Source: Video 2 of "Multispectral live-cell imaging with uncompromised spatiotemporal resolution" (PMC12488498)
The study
The authors build an eight-camera module that records eight colour bands at once, and an iterative algorithm (RLSU) that computationally assigns the mixed light to individual fluorophores. They test both on living cells.

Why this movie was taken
It is part of the tests on a spinning-disk confocal microscope (63x oil objective, 37 °C). From the text, the cells are human U2OS cells transfected with the six-colour ColorfulCell plasmid and stained with LysoTracker Yellow; the caption itself does not name them. Panels, top row: nucleus (TagBFP, dark blue), plasma membrane (Cerulean, lighter blue), mitochondria (mAzamiGreen, shown red), Golgi (Citrine, shown green). Bottom row: ER (mCherry, shown orange-brown), peroxisomes (iRFP670, shown cyan), lysosomes (LysoTracker Yellow, shown magenta), merge. Colours are display colours. Probably a single plane over time and unmixed with RLSU, but neither is stated for this file. Printed clock 0 to 735 s, 50 frames, so about 15 s apart. Scale bar length not given.

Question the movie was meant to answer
How are the seven labelled structures distributed in each panel, does signal from one appear in another's panel, and how do they move or change over time?

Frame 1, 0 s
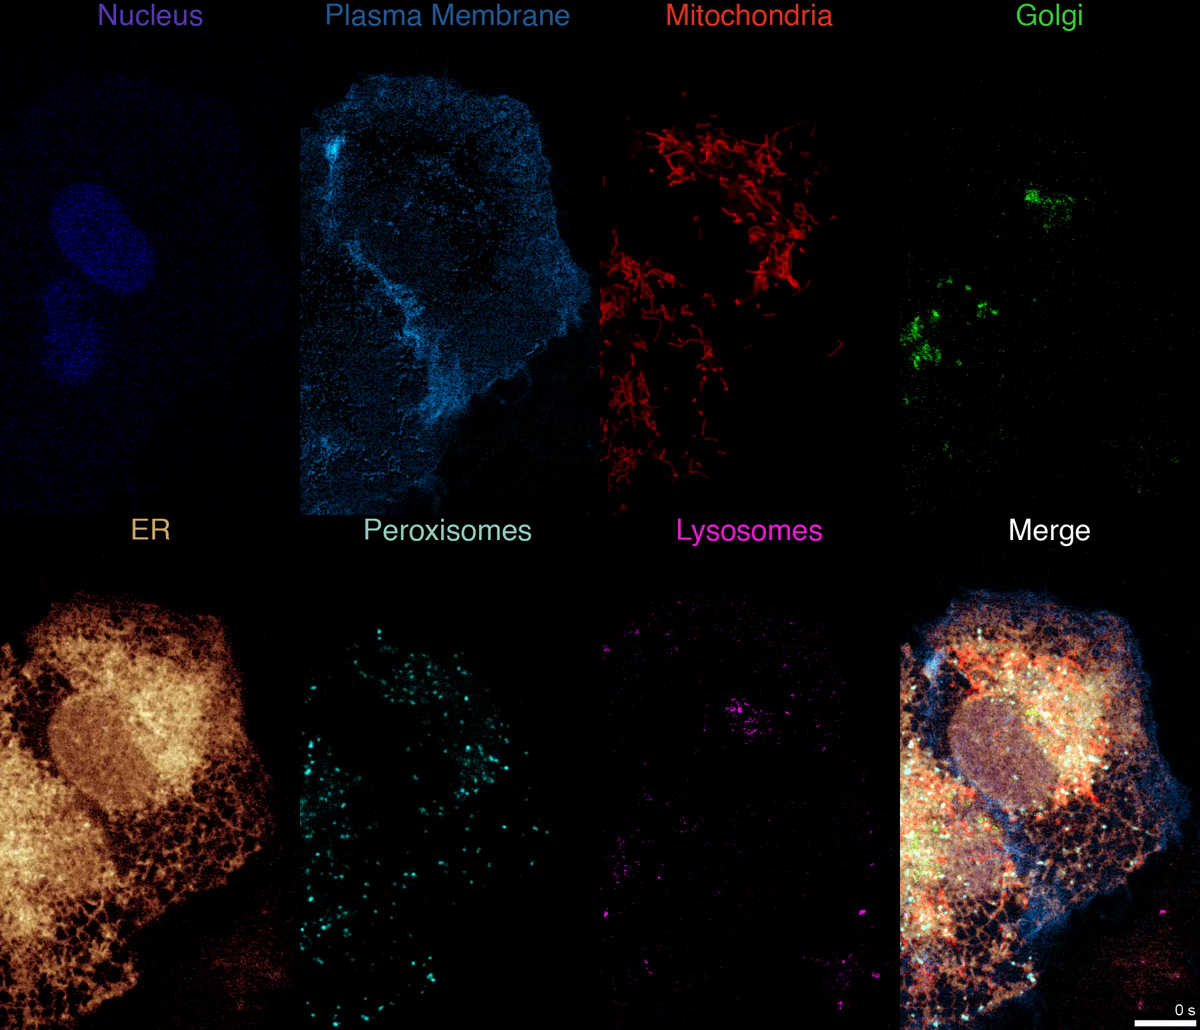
Two neighbouring, probably interphase, human cells share seven labelled compartments that work as one traffic system. The ER makes membrane and secretory proteins, the Golgi sorts them, lysosomes degrade cargo, and mitochondria and peroxisomes share lipid oxidation. In other work, microtubule motors position these organelles and ER contacts guide their remodelling. The movie asks whether unmixing keeps them separate while they move; no perturbation is described.

Both cells look well spread and intact. TagBFP fills two oval nuclei, and Cerulean is strongest where the cells meet, probably from overlapping or folded membrane. The ER is dense around the nuclei and opens into a tubular network toward the edge. Its mCherry signal over the nuclei may come from ER above and below, or from imperfect unmixing. Mitochondria are mostly short, separate tubules, and peroxisomes are scattered puncta among them. The Golgi is compact beside the upper nucleus and more scattered in the lower cell.

LysoTracker clusters where Citrine marks the Golgi in both cells. Lysosomes often gather near the centrosome, but these dyes overlap spectrally, so residual Citrine is possible. Puncta beyond the cells' edge are better candidates for true acidic organelles, perhaps in a poorly transfected neighbour, because LysoTracker dominates there. Even so, weak Citrine and mCherry spots already sit on them, so some LysoTracker light may leak into the Golgi and ER panels.

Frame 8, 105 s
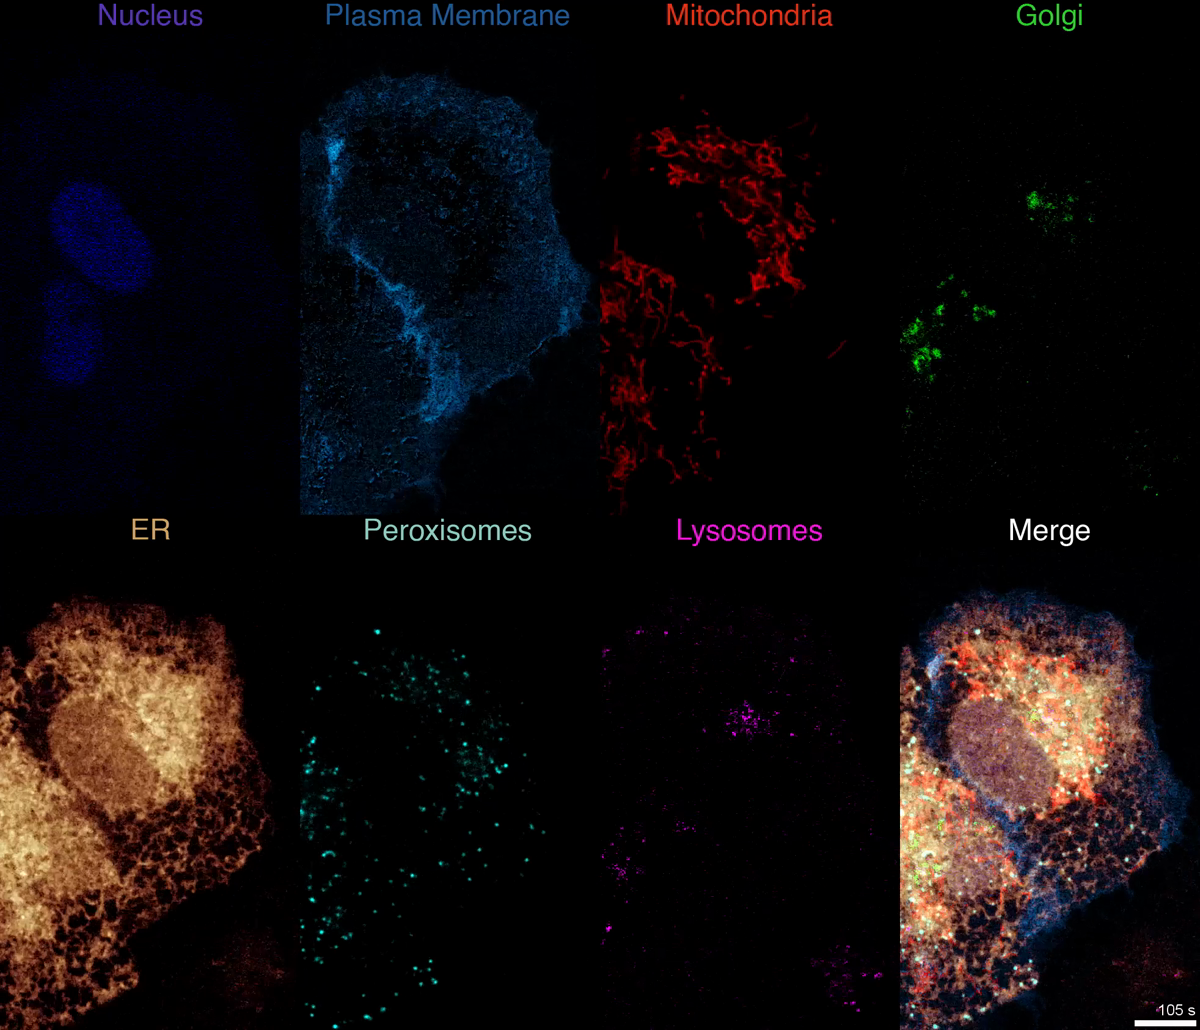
Over these 105 s, the organelles move locally while the cells' overall layout holds. The nuclei, Golgi clusters and cell-cell border stay in place, so the cells are not migrating noticeably. Lysosomes and peroxisomes change position most, mitochondria bend and slide without becoming clearly more joined, and no fusion can be traced. The peripheral ER swaps individual tubules and junctions while its meshes stay about as open as at 0 s, so growth and loss of tubules roughly balance. Many peroxisomes still keep recognisable positions, as expected if they are tethered or only jostled.

A bright LysoTracker punctum beyond the cell edge travels about a quarter of a nuclear length alongside the upper cell's margin by 45 s, which suggests transport in the poorly labelled neighbour. It stays until 60 s, then is nearly lost from 75 s, probably by leaving the plane.

Near the upper Golgi, LysoTracker strengthens by about a quarter while Citrine slightly falls, and the lower cell has at least as much Citrine but far less LysoTracker. Simple Citrine bleed-through is therefore unlikely to explain the whole cluster.

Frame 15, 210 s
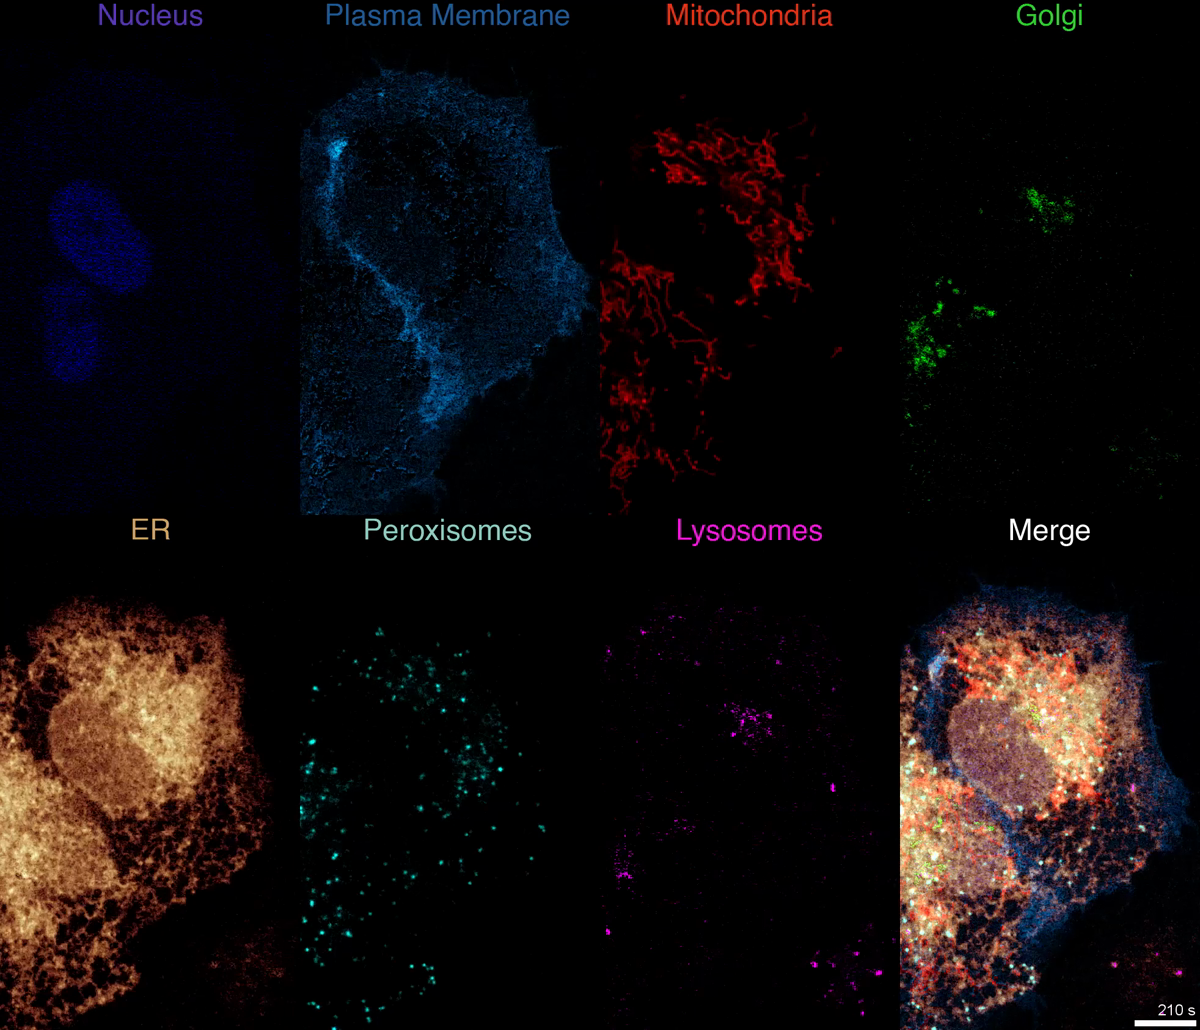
The clearest event is a lysosome being carried outward in the upper cell. A LysoTracker punctum becomes distinct outside the perinuclear cluster at 135 s and covers nearly half a nuclear length toward the cell margin by 195 s, in two runs separated by a pause at 165-180 s, then nearly stops. Directed runs with a pause suggest kinesin-driven transport along a microtubule rather than diffusion, though no microtubules are labelled. Peroxisomal iRFP670 is absent there, but faint Citrine and mCherry spots sit on it. LysoTracker is much the strongest, so it is still best read as an acidic organelle, with some of its light perhaps assigned to other panels.

Beyond the cells' edge, bright LysoTracker puncta are again present, so the earlier loss there was probably movement or focus rather than general dye depletion.

An isolated mitochondrion near the upper cell's margin begins to curl up. It stays a straight rod until 135 s, then its outer end bends back and its length falls by almost half by 210 s, while its label becomes more concentrated. That fits coiling better than loss of material. Cerulean shows fine spikes along the upper cell's outer margin, either filopodia or retraction fibres, while nuclei and Golgi stay put.

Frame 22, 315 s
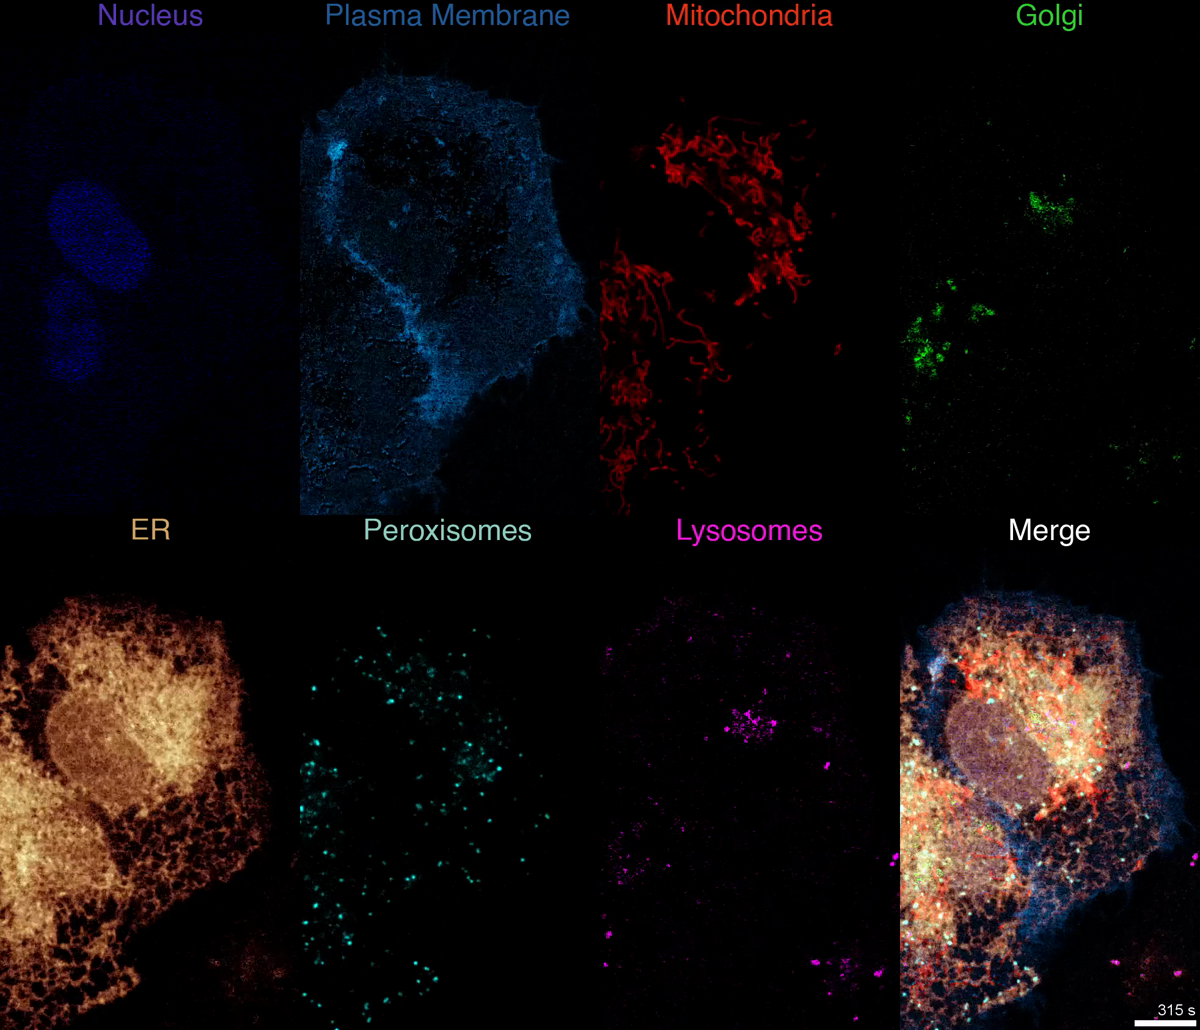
Lysosomes now show two speeds. In the upper cell, the one carried outward earlier stays paused near the margin, then creeps back toward the perinuclear cluster, covering only about a sixth of a nuclear length in 105 s. It is probably docked, or held between opposing kinesin and dynein pulls. Beyond the cell edge, a pair of LysoTracker puncta appears by 270 s and moves together about a third of a nuclear length alongside the cell's margin until 315 s, probably in the poorly labelled neighbour, which also shows faint mCherry.

The pair sharpens the unmixing picture. Weak Citrine and mCherry spots ride with it and mark other LysoTracker puncta in that neighbour, so some LysoTracker light probably leaks into both the Golgi and ER panels. Real mCherry inside lysosomes is an alternative for the ER panel: in other work, mCherry cut from ER reporters resists acid and proteases there (PMC11864615).

The upper cell's isolated mitochondrion closes into a compact loop about half its original length and stays so to 315 s. The peripheral ER keeps reshaping its meshes, while nuclei and Golgi clusters stay anchored; no mitochondrial fusion is traceable.

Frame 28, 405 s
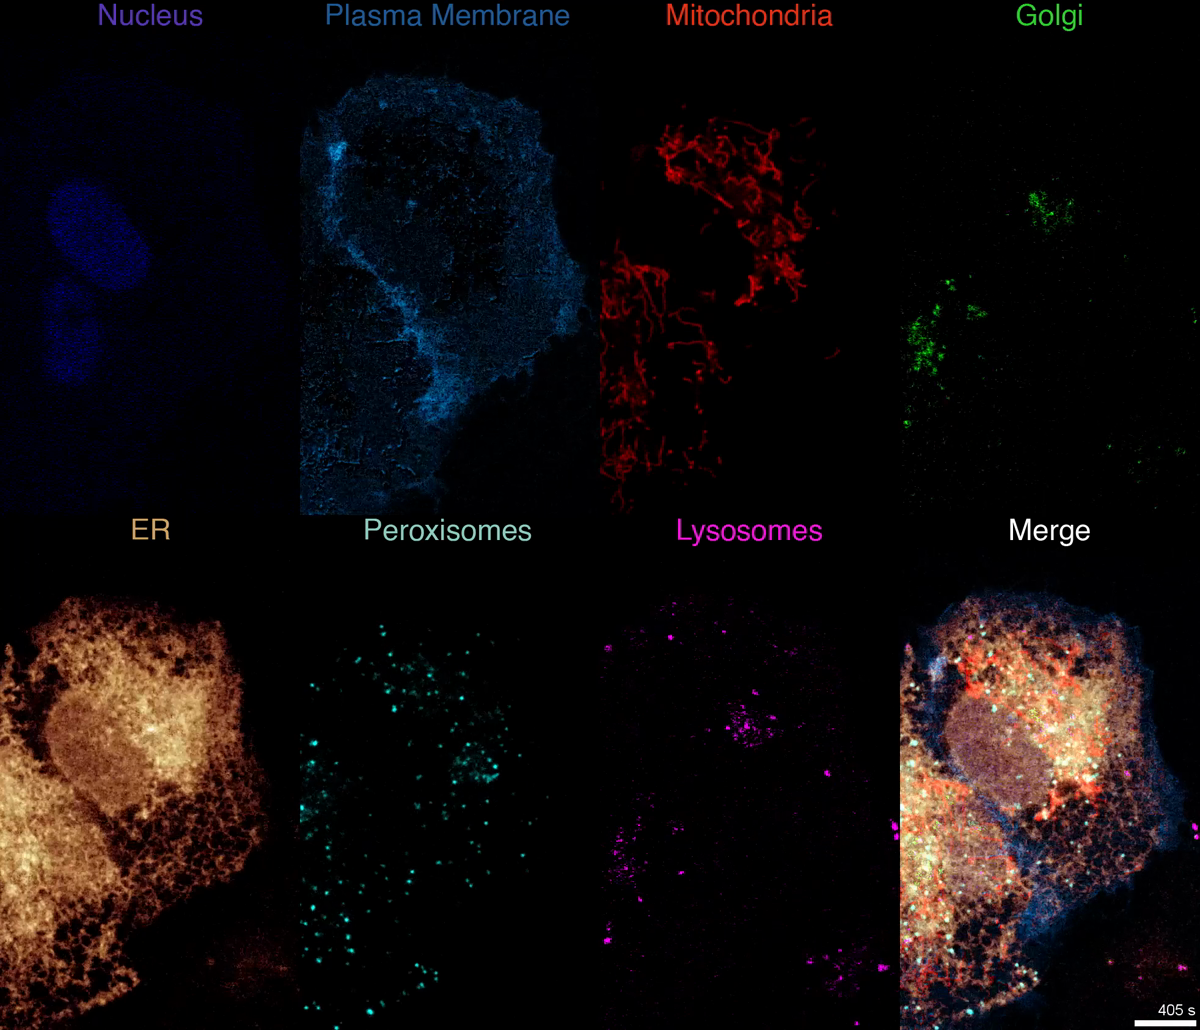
Outside the two bright cells, lysosomes are still moving, while inside the upper cell the lysosome near the margin remains held. The LysoTracker pair in the neighbour travels alongside the margin by about a fifth of a nuclear length, slowing after about 375 s, so it is probably being transported together or drawn along by the same structure. Faint Citrine and mCherry signals shift with the pair, which strengthens the case that LysoTracker leaks into those panels. The lysosome near the upper cell's margin barely moves until 360 s, then shifts by less than a tenth of a nuclear length, reversing its earlier creep; it is probably tethered.

LysoTracker has been rising slowly in all three cells: over the lower cell's Golgi it is about twice its level at 0 s, and over the upper cell's about 1.7 times, with no rise in Citrine. Continued dye uptake, lysosome gathering or a changing signal assignment could each explain it.

The upper cell's isolated mitochondrion springs open between 345 and 360 s, from a compact loop to a curved rod nearly twice as long. Its coiling was therefore reversible and is not lasting fragmentation. ER meshes continue to shift, while nuclei and overall Golgi positions hold.

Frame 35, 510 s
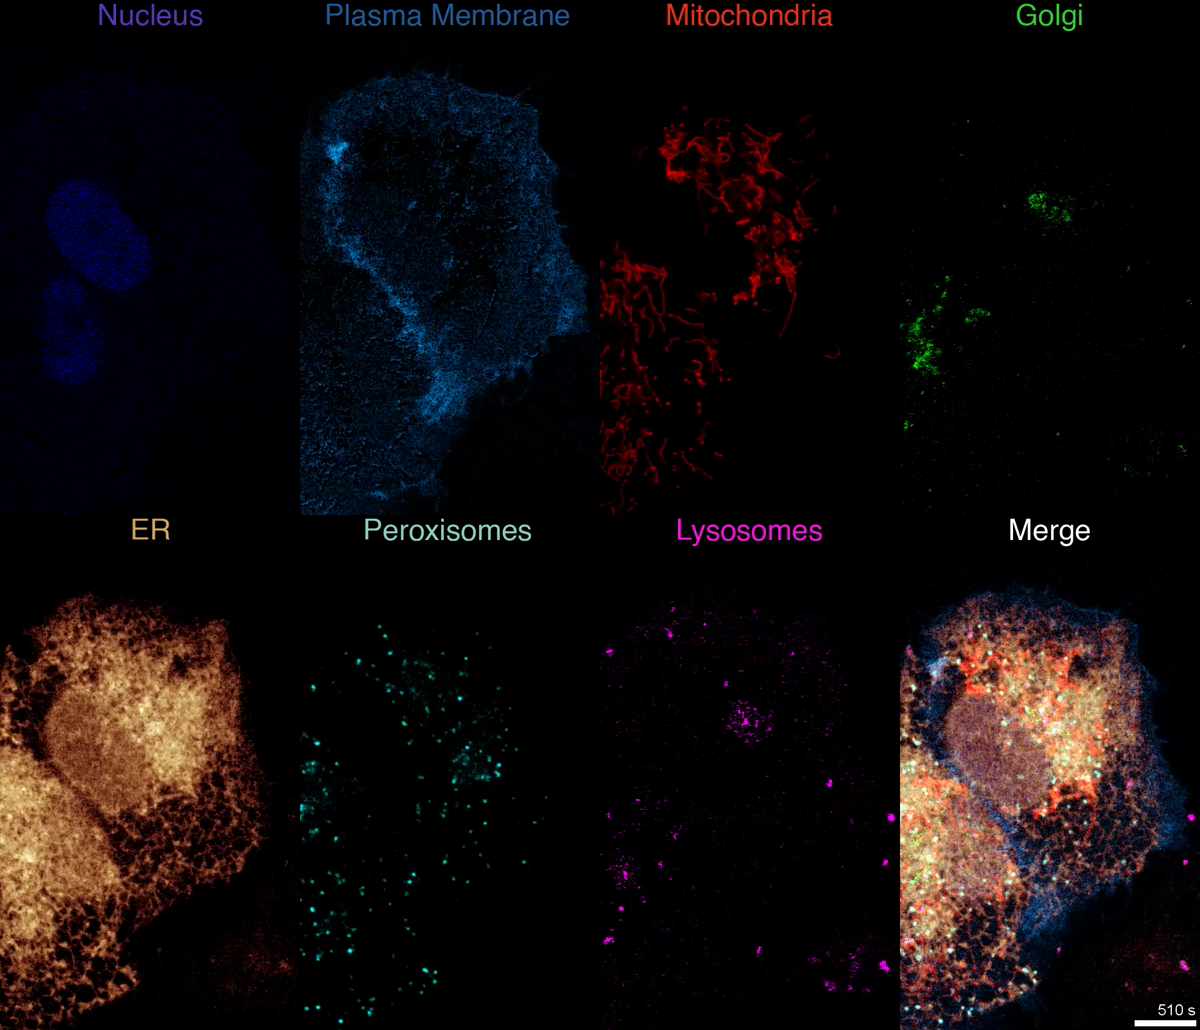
The upper cell extends a mitochondrion into peripheral ER. A short hooked tubule at the cluster's edge straightens, and its tip advances in every interval from 435 to 495 s by about a quarter of a nuclear length, reaching about a third of a nuclear length beyond the cluster and holding at 510 s. The successive advance makes a true extension more likely than a tubule drifting into focus; a kinesin probably pulled it along a microtubule. An ER strand already lay along this course from 0 s, so the mitochondrion and ER may share a track, or the ER may guide it. Cerulean gains a paired dark and bright line along the new tubule, a likely unmixing or alignment residue.

The neighbour's LysoTracker pair separates mainly between 450 and 465 s, ending about a third of a nuclear length apart. These organelles were therefore not permanently joined. The lysosome near the upper cell's margin drifts outward until about 435 s, moves back by 480 s, then outward again by 510 s. Such reversals fit competing kinesin and dynein better than the rigid tether I favoured.

LysoTracker over the lower cell's Golgi is roughly level, within its frame-to-frame scatter. The nuclei and main Golgi clusters remain anchored.

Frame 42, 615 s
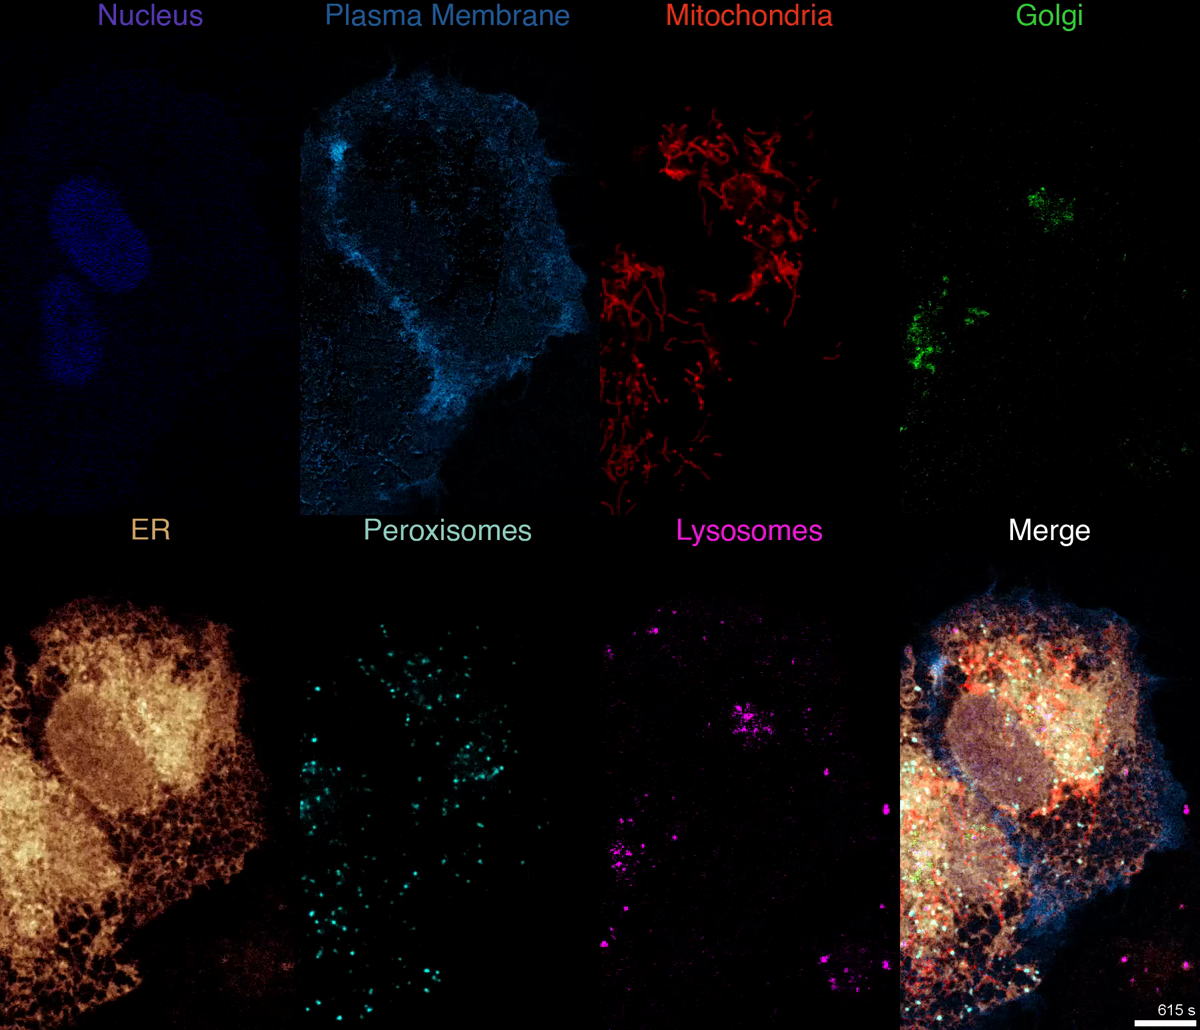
The upper cell's plasma membrane carries more thin spikes: from about 540 s one stands out on the outer margin, and by 600-615 s longer ones project from the upper edge. The cell body does not advance with them, so these are probably filopodia probing outward, although retraction fibres coming into focus would look alike.

The mitochondrion that extended into the peripheral ER draws back slightly, mainly between 540 and 555 s and by less than a tenth of a nuclear length, and then carries a short side stub. It still follows the same course. The isolated mitochondrion near the margin shows a gap between its curved rod and a small outer spot from 540 s; this could be a constriction or a stretch out of focus, so I do not call it fission.

In the neighbour, the LysoTracker puncta continue to part until about 540 s, when the moving one dims. The one that stays put looks elongated or doubled at 585-600 s, perhaps two lysosomes touching, and faint Citrine still coincides with it, consistent with leak. The lysosome near the upper cell's margin only jitters by about a tenth of a nuclear length.

LysoTracker over both Golgi clusters is again higher by 615 s, continuing the slow rise without matching Citrine. The nuclei and Golgi remain anchored.

